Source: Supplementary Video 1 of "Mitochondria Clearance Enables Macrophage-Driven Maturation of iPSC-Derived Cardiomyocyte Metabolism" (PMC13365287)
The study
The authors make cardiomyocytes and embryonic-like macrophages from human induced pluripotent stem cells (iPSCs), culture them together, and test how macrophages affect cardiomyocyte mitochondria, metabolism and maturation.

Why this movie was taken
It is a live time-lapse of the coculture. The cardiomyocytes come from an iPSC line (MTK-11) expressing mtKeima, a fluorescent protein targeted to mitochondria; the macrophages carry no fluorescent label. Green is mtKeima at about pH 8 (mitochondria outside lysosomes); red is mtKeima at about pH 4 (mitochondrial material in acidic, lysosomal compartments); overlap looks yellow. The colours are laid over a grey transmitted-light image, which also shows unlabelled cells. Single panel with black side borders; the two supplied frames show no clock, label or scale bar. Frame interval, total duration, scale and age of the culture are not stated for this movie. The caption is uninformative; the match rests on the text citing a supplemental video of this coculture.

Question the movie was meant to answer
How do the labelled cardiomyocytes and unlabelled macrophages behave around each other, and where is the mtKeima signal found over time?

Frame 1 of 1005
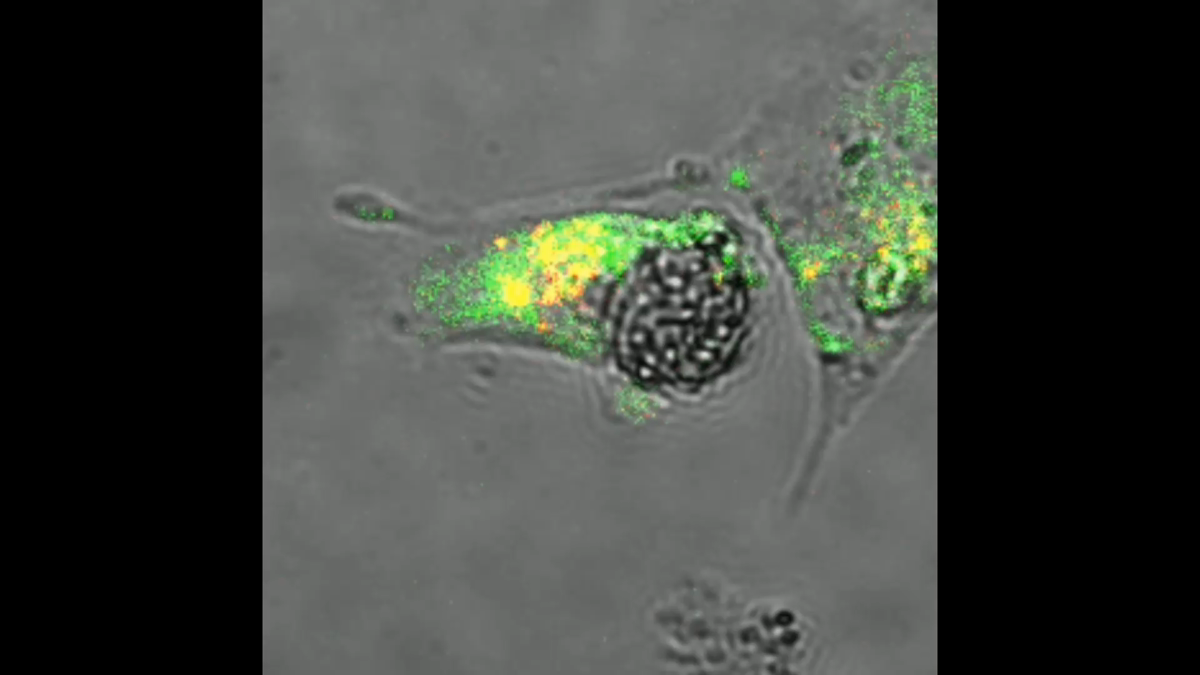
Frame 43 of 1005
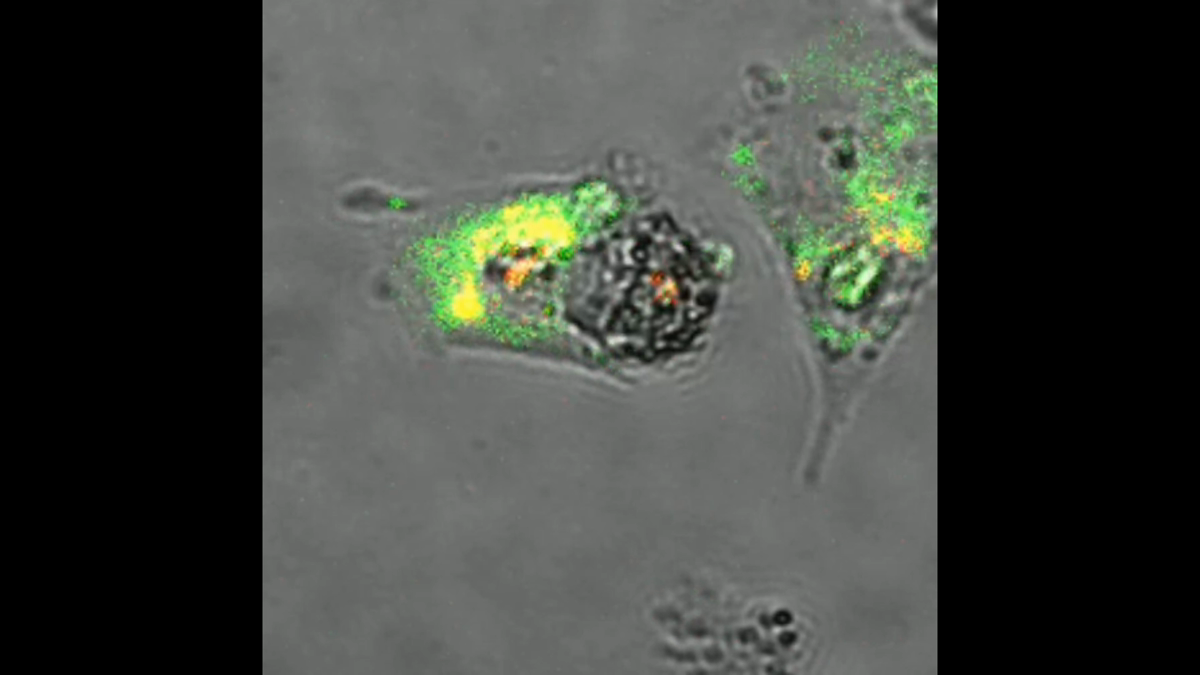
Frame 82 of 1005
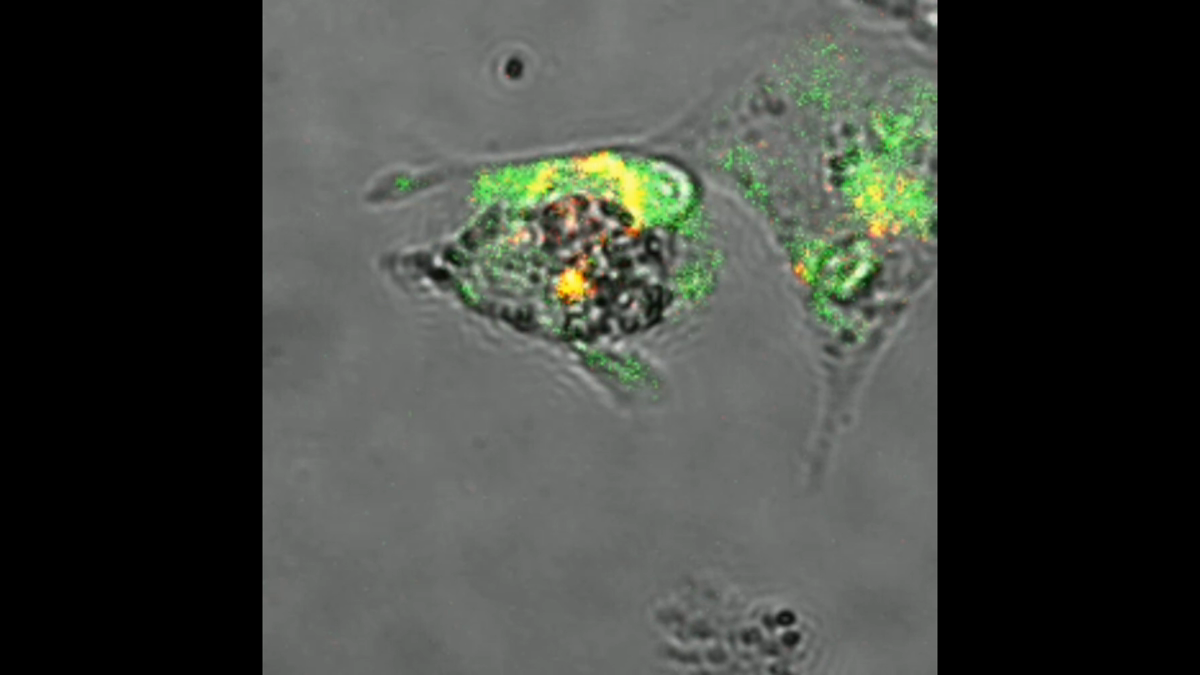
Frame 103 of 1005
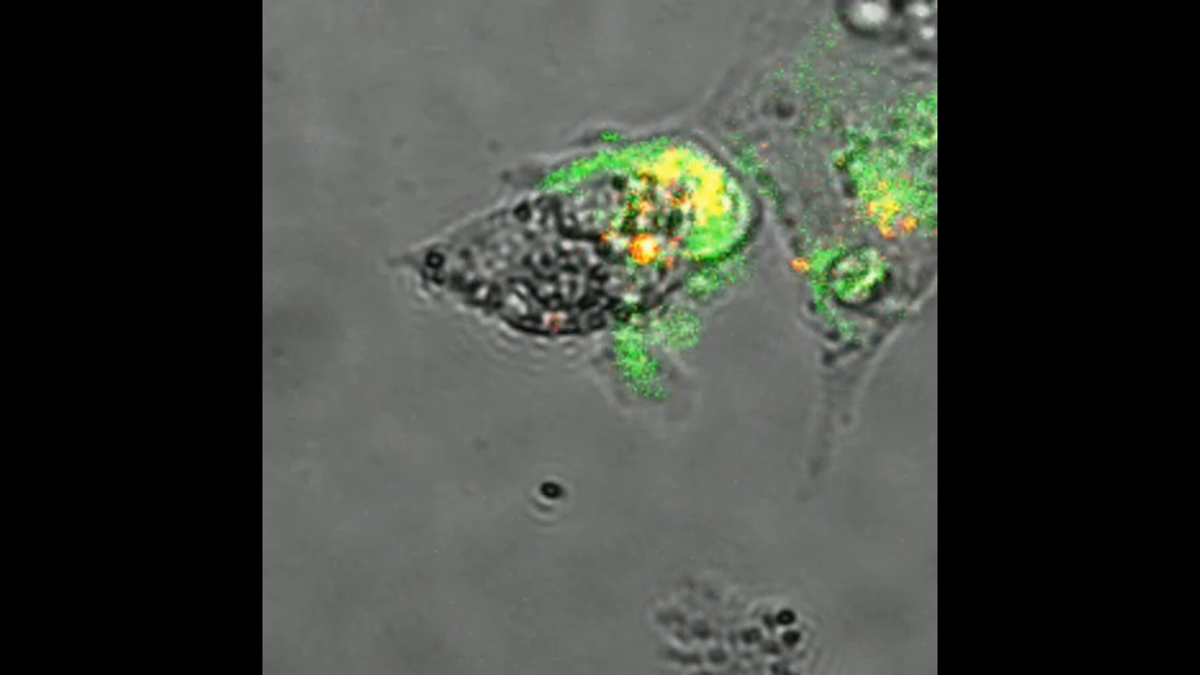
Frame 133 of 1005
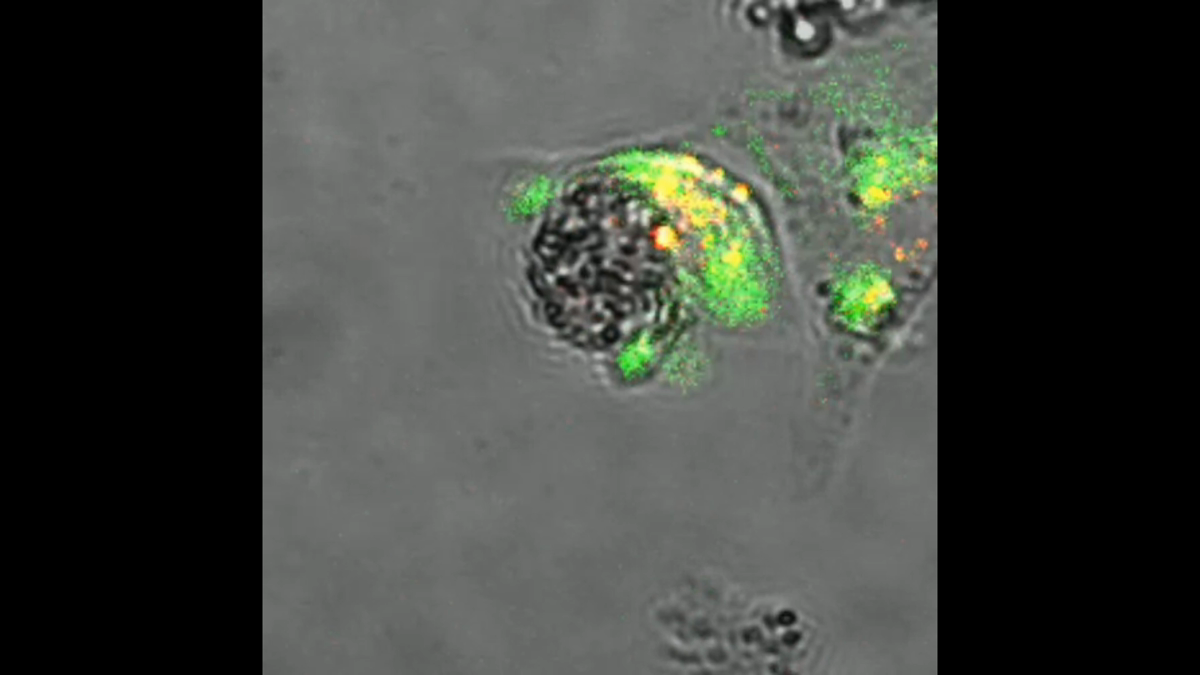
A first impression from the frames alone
A cardiomyocyte arm withdraws and leaves mtKeima behind in the macrophage, which becomes mostly acidic: an uncircled candidate for nibbling. Seen: at frame 1 a labelled arm drapes over the macrophage, with a small mixed spot near its end. By 29 the arm has pulled back but a mixed spot remains within the macrophage's outline. By 43 this is a compact, mainly acidic cluster. The movie's circles do not mark this. Established: macrophages can bite off pieces of living cells (trogocytosis), and phagosomes acidify. Inference: the arm tip may have been pinched off, so this could show a source, an entry and acidification in sequence, which the circled switches do not. The spots are not tracked in 3D, and an arm lying above or below could mimic it.

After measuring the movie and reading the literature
Macrophage gains acidic label after a heart-cell arm withdraws
In one macrophage, once, specks of a heart cell's mitochondrial label remained within its outline after the heart cell's arm pulled back and looked mostly acidic a few images later, but they could not be followed as one bitten-off piece.

Heart muscle cells discard worn mitochondria and macrophages take them up. Whether macrophages only collect shed packets or also bite living cells matters, and this opening stretch was proposed as a bite: an arm withdraws, a piece stays, the piece acidifies.

What a bite requires is mostly missing. No image shows a pinch. Enclosure by the macrophage membrane cannot be tested in one plane without a membrane marker. Following one piece was tried and failed. By eye, only one of three arm withdrawals in this single cell pair leaves a new mixed spot.

The snapshots are nevertheless real. The stretch holds nine acquired images. In the first two, a green arm lies over the macrophage rim with a mixed spot near its tip. By frame 11 the arm has gone and weak spots remain within the outline; by 41 there is a compact, mainly red cluster. The red share rises from 0.29 at frame 7, when arm green is included, to 0.62 at 41, and red-dominant area from 1 to 910 pixels. None of 48 overlapping apertures on the neighbouring cardiomyocyte changes as much, and dark debris is colourless. One smaller neighbouring region did drift from 0.28 to 0.46.

The link between snapshots is weak. At frame 17 three spots compete to be the successor, the brightest at the top rim. The brightest spot's red share goes 0.66, 0.42, 0.72 at 21, 27 and 31. Both colours grow after a dip, suggesting added material or a focus change. This is not decisive: in the authors' own circled event green stays flat while red rises fivefold. Labelled material also remains on the far rim at 31-41, so overlap is open.

My reading, about 55%, is that this one macrophage acquired cardiomyocyte mitochondrial material here, probably as several small pieces. Uptake, mechanism and lysosomal identity are inferred. A single bitten and acidified arm tip is about 15%.

The paper already reports this transfer from this movie, drawn as export followed by phagocytosis, without marking this window or speaking of nibbling. Its upper example pair in Fig. 3B appears, by eye, to run opposite to movie order. Biting of living cells is established elsewhere in 3D, with some protrusions retracting unpinched and sampled material relatively spared from lysosomes (PMC13253326), and in adipocytes (PMC4669775). What is left as new is one unmarked moment. Raw two-channel z-stacks at short intervals, with membrane markers on both cells, would decide it.

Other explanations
1) Cardiomyocyte material, including its own acidic mitolysosomes, above or below the macrophage in projection: about 27%. For: many red/yellow spots in that cell, green still on the far rim at 31-41, draping again from about frame 82. Against: spots stay within the outline after the arm leaves, and red remains inside at 801. Not excluded for frames 1-43.
2) Material already in the macrophage, or already acidic, coming into focus: about 13% as sole cause. For: the spot is already 0.32-0.38 red at 1-7, both channels rise, and no record precedes frame 1. Against: almost no red-dominant interior area at 7; an out-of-plane store is possible.
3) Shed vesicles engulfed rather than bitten: lies within the 55% and cannot be separated here; it is the paper's framing (Fig. 4B).
4) Gain drift, bleaching, compression or texture as the whole effect: under 5%. Macrophage autofluorescence has no control here.

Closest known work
PMC13365287 (source, opened): nearest. Same movie, same claim of cardiomyocyte mitochondria passing to a macrophage and appearing acidic. Left as new: only an unmarked earlier moment, associated with an arm withdrawing; no new kind of event.
PMC13253326 (opened): macrophages stretch living cells and pinch off submicrometre vesicles, imaged in 3D; some protrusions retract without detectable pinching; sampled material is relatively diverted from lysosomes. Same proposed mechanism; differs in cells and reporter, and its fate result does not favour acidification of nibbled pieces.
PMC4669775 (opened): human macrophages bite pieces off living adipocytes in time-lapse; no mitochondrial pH reporter.
PMC9846603 (review, opened): cardiac exophers with damaged mitochondria taken up by resident macrophages; shedding, not biting.
PMC3022012 and PMC5964317 (not opened, abstracts only): macrophage trogocytosis of opsonised B cells; microglial presynaptic trogocytosis.

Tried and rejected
Global gain, bleaching or channel drift: rejected (neighbour cell 0.25-0.27; 0 of 48 null apertures). Texture or compression colour: rejected. Saturation: clipping <=0.2%. Following one fragment: failed at frame 17 and by brightness. 'Green must fall if one piece acidifies': tried on the authors' circled event, where green stayed flat while red rose fivefold, so I no longer treat it as decisive. Repeat at other withdrawals: by eye, 1 of 3, not a blinded or exhaustive count. Automatic macrophage segmentation failed after about frame 77; those rows were not used. The first memory-heavy script crashed. Matching Fig. 3B to frames was by eye, because the figure file was not in the sandbox. Nine literature searches.

